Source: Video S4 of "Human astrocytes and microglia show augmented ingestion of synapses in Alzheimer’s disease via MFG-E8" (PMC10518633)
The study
The authors ask how human glial cells, astrocytes and microglia, handle synaptic material in Alzheimer's disease (AD), using postmortem brain sections and live cultures of glia given synapse-enriched fractions (synaptoneurosomes) prepared from frozen human temporal cortex.

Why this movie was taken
It is an example of the live-imaging assay on primary human microglia, isolated with CD11b beads from tissue around a brain tumour removed at surgery and cultured for about a week. Synaptoneurosomes from AD brain, tagged with pHrodo-Red, were added to the cells before imaging on an ImageXpress high-throughput microscope (20x air objective, 37°C). White is most likely the Hoechst nuclear stain; red is pHrodo-Red, a dye that becomes bright in acidic surroundings such as the phago-lysosomal compartment. Single panel, one field of view, 37 frames. No clock or scale bar is visible; the assay was described as imaged every 5–10 min over 2–3 h, but the exact interval of this file is not given.

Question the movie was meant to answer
Does red signal change over time in this culture, and if so when, where relative to the nuclei, and in how many of the cells?

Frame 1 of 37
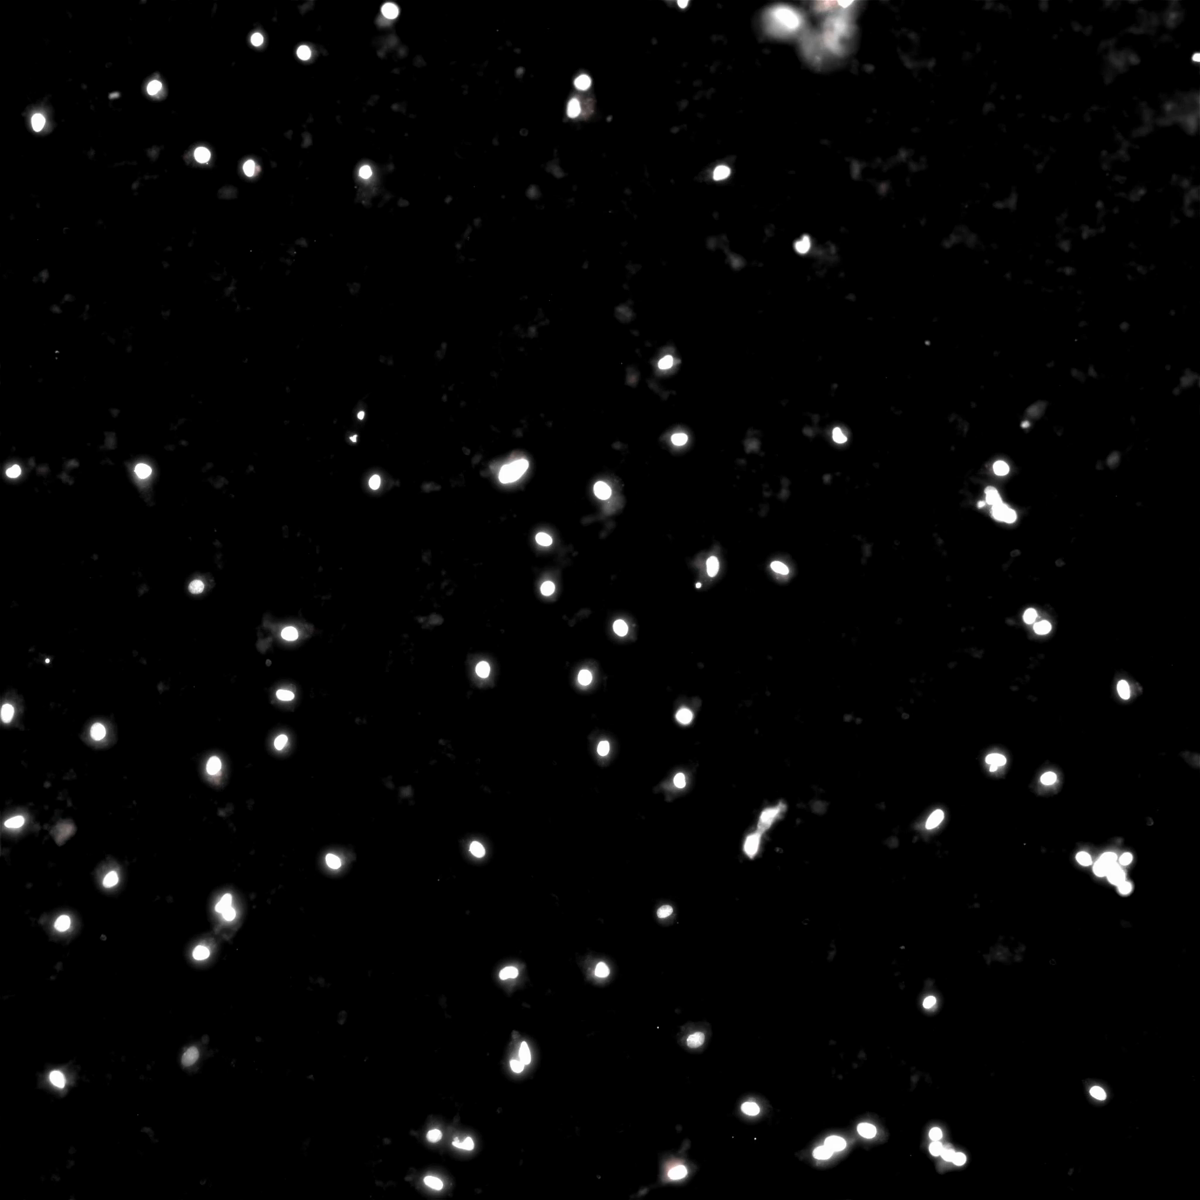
Primary human microglia, about a week after isolation, have just met synapse-enriched fragments from AD cortex, and almost none of this cargo is yet in an acidic compartment. Some 75–80 nuclei are visible, probably Hoechst-stained, mostly single and compact with a few tight clusters. Cell borders and processes are unlabelled, so the thin haze around many nuclei only hints at the cell bodies.

Microglia are the brain's resident phagocytes. From other work, their receptors bind targets such as exposed phosphatidylserine or complement-tagged material, actin closes the membrane around it, and the phagosome acidifies through proton pumps and fusion with lysosomes. pHrodo-Red reports that last stage, so fragments that are bound, or engulfed but still near neutral, stay dim. The faint patches between cells could be settled synaptoneurosomes or debris, but the frame cannot tell which.

pHrodo is barely detectable: a weak trace lies beside the nucleus in a handful of cells, and in a few patches, including a blurred clump at the field's edge. These could be early acidified cargo or lipofuscin-like autofluorescence, common in human microglia. The assay now asks whether signal builds beside the nuclei, how soon, and in what share of cells.

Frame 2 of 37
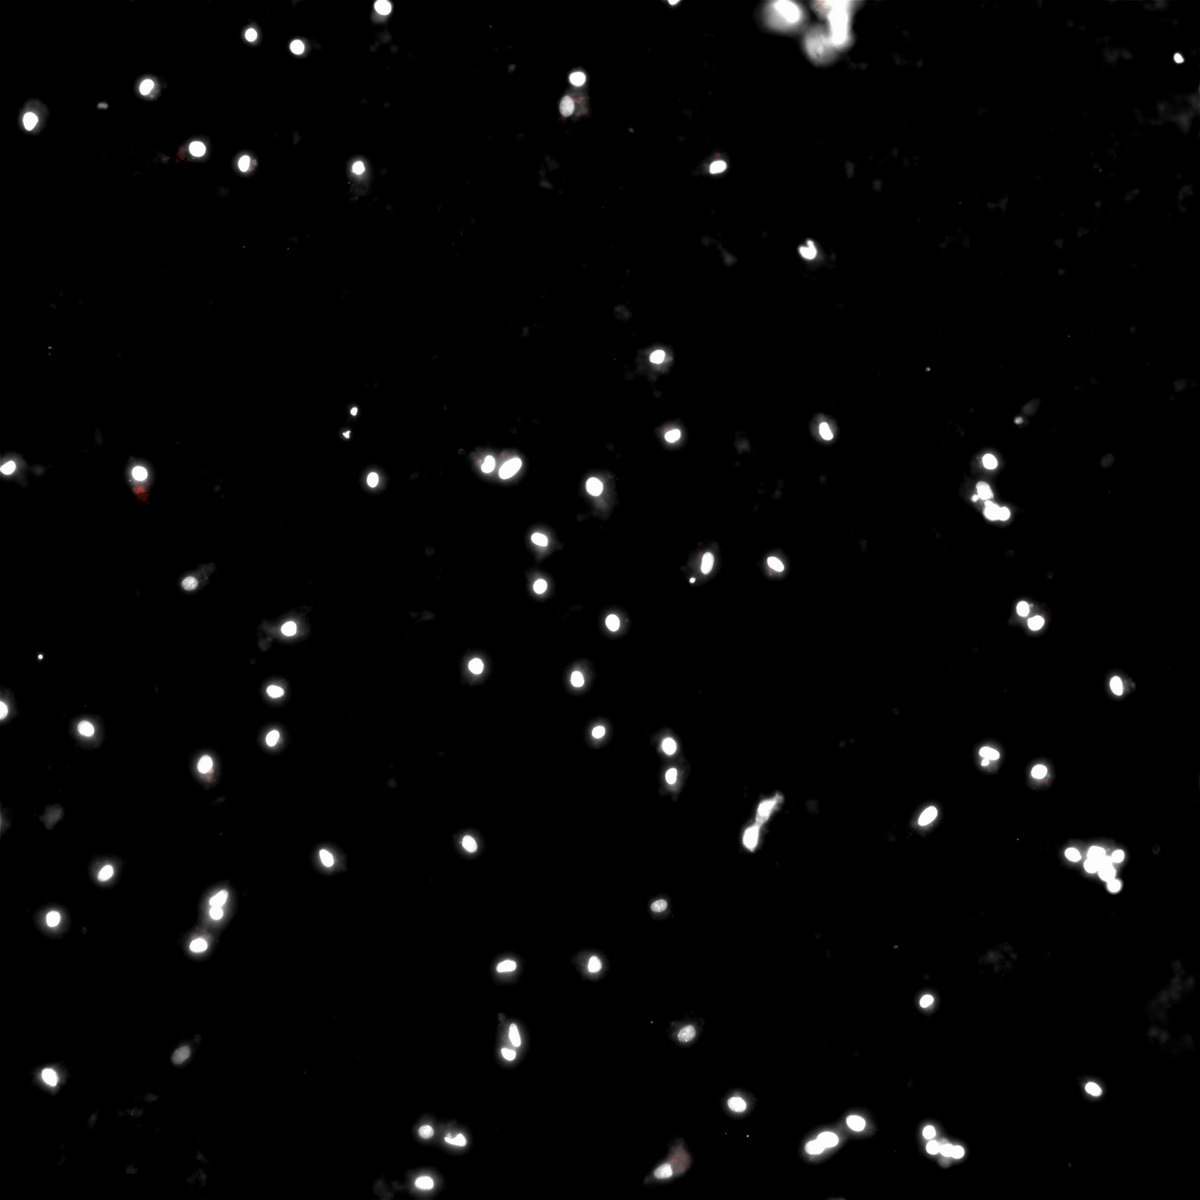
The first microglia are now acidifying material they hold. pHrodo has risen most clearly in one cell, as a compact patch packed against one side of its nucleus where the previous frame showed only pale haze. Fainter signal lies beside the nucleus in roughly four to six others, some of which already had a trace. The vast majority of the cells remain dark. A patch beside the nucleus, rather than over it, fits phagosomes maturing and fusing with lysosomes, which in other macrophages gather near the nucleus. The uneven start probably reflects which cells met cargo first, though one interval cannot rule out autofluorescence brought into focus.

The cells are also motile: one nucleus has moved to sit beside a neighbour, and a bright nuclear mass has resolved into two nuclei, more likely overlapping cells parting than a division. The faint patches between cells have dimmed even far from any nucleus, so focus or settling explains this better than uptake.

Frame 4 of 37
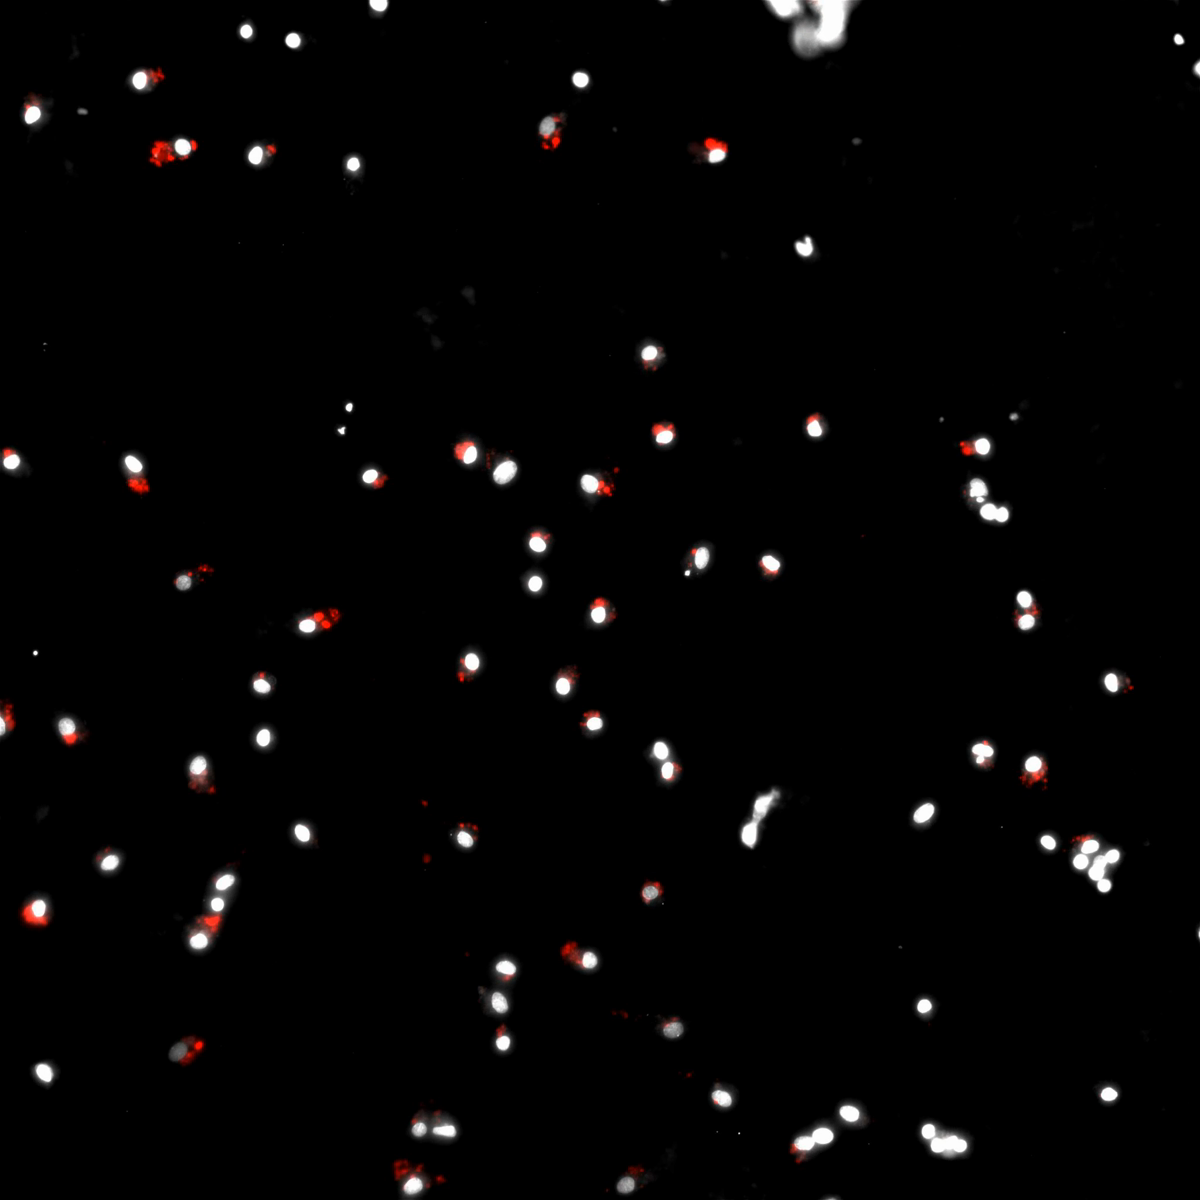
The culture has moved from a few early responders to widespread acidification of cargo. pHrodo now marks roughly 45–50 of about 80 nuclei, with signal appearing in many cells one frame ago and then brightening and spreading to more. At the stated imaging rate this took perhaps 10–20 minutes, which suggests many cells had already bound or engulfed fragments that were still dim. Proton pumping and lysosome fusion would then light them up nearly together.

The signal is granular and usually lies to one side of the nucleus, as expected for many separate phagosomes gathering in the bulk of the cytoplasm. This sustained rise makes autofluorescence brought into focus, which I left open earlier, an unlikely main explanation. A few puncta lie away from any nucleus, possibly in unlabelled processes.

Uptake remains uneven: many single cells and most cells in the tight clusters are still dark. Clustered cells may expose less membrane to cargo, or some dark nuclei may belong to unhealthy or non-microglial cells.

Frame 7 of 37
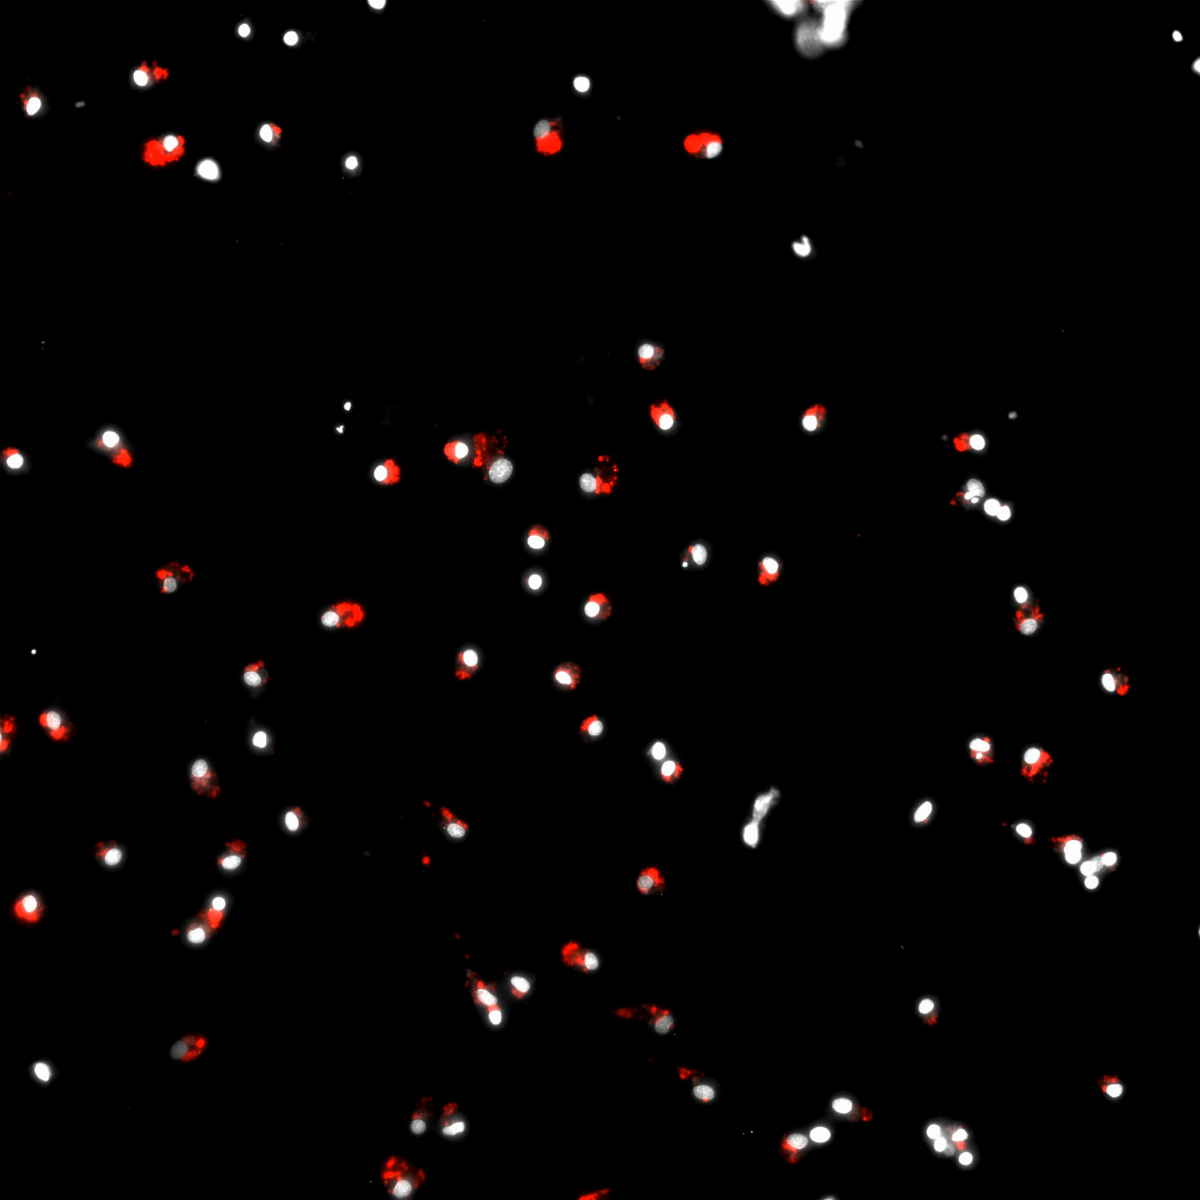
The microglia are now mainly adding to their acidified load, and recruitment of new positive cells has slowed. Between frames 4 and 7, separate granules thicken steadily into packed masses beside many nuclei, probably as more phagosomes acidify and crowd or fuse together; this resolution cannot show fusion itself. Late responders still join, raising the share to roughly 55–60 of about 80 nuclei. One cell with a large oval nucleus goes from almost dark to a wide field of granules. Signal also appears in some clustered cells, so clustering delays uptake at most.

Several puncta that lay away from nuclei now line up with granular trails leading to cells that moved toward them. This supports the idea that they sit in unlabelled processes, though collected fragments remain possible.

About a quarter to a third of nuclei stay dark. One bright, pHrodo-negative nucleus appears abruptly while its neighbours persist, so it more likely drifted in than arose by division.

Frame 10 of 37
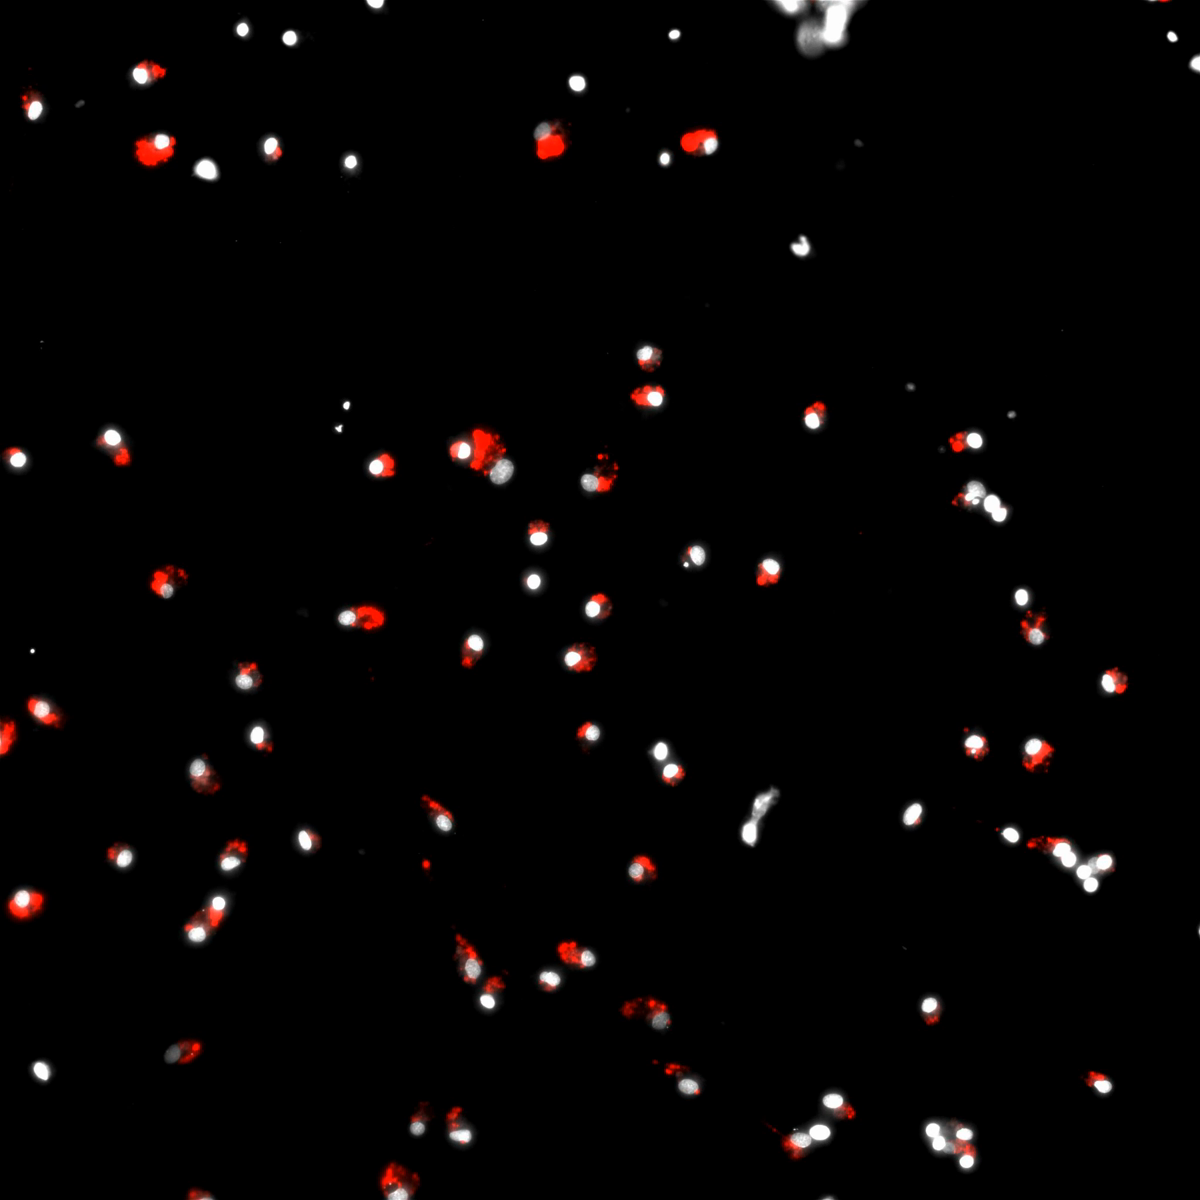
The microglia keep enlarging their acidified load, but entry of new cells has slowed to a trickle. The large-nucleus cell flagged earlier changes most: its scattered granules fill into a nearly continuous mass beside the nucleus, probably as more phagosomes acidify and crowd together. The fullest cells look little changed, though a saturated display could hide further gain. One previously almost dark cell gradually acquires a small patch, taking the positive share to only about 60 of 80 nuclei.

Loaded cells still migrate, carrying their granules with them. In several, the nucleus advances toward its granular trail, supporting cargo within leading processes. One isolated punctum stays put as a nearby cell moves away, so not every outlying spot belongs to such a process; it may be a detached fragment.

Several isolated nuclei stay dark and nearly immobile, perhaps unhealthy or non-phagocytic cells. Two small pHrodo-negative nuclei appear abruptly, probably drifting in.

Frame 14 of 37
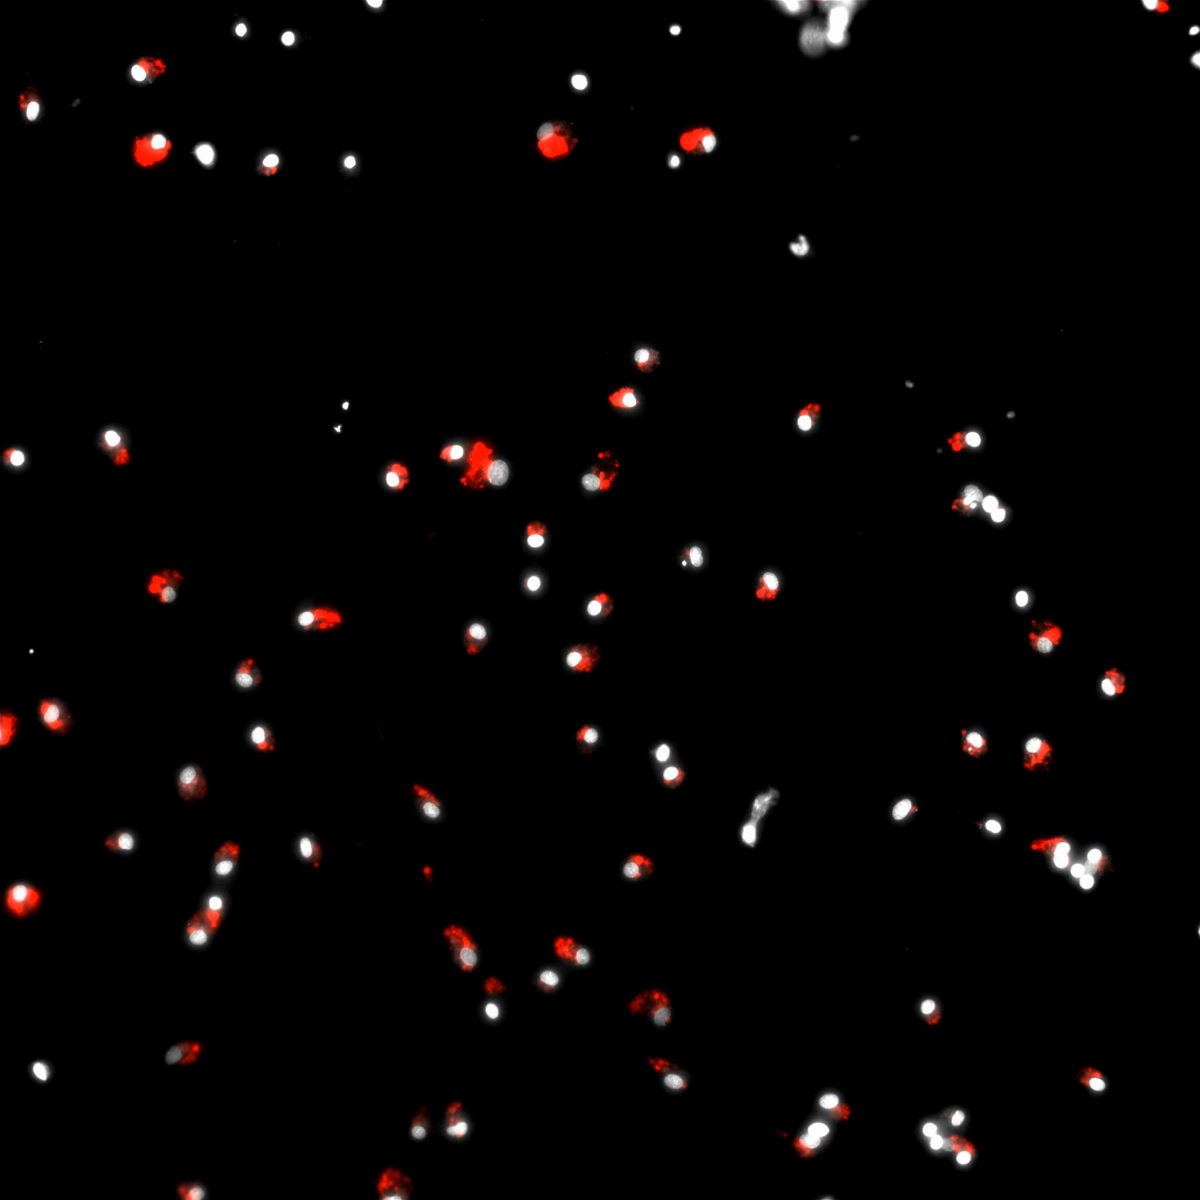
The microglia have largely reached a plateau in who takes up cargo, and their net gain in acidified cargo has ended. Total pHrodo peaks around frames 10–11 and is about 4% lower by frame 14, so new acidification no longer outpaces whatever removes or dims signal. Acidified material still marks about 60 of 80 nuclei. One previously near-dark cell gains a tiny patch, and another packs scattered granules into a denser mass, probably by crowding.

What changes most is where the cells carry their load. Loaded cells crawl with their cargo, but its position varies. One elongated cell advances steadily with its nucleus in front and its cargo trailing, while others move cargo-first. The earlier idea of leading processes therefore holds for only some cells. The large-nucleus cell's smaller neighbour draws away with its own patch, showing that the two loads belong to separate cells.

Another nucleus separates from a granular clump, which may lie in a stretched, unlabelled rear process or belong to something else. A pHrodo-negative nucleus also shifts gradually while neighbours hold still, so lack of signal need not mean immobility, although passive drift remains possible.

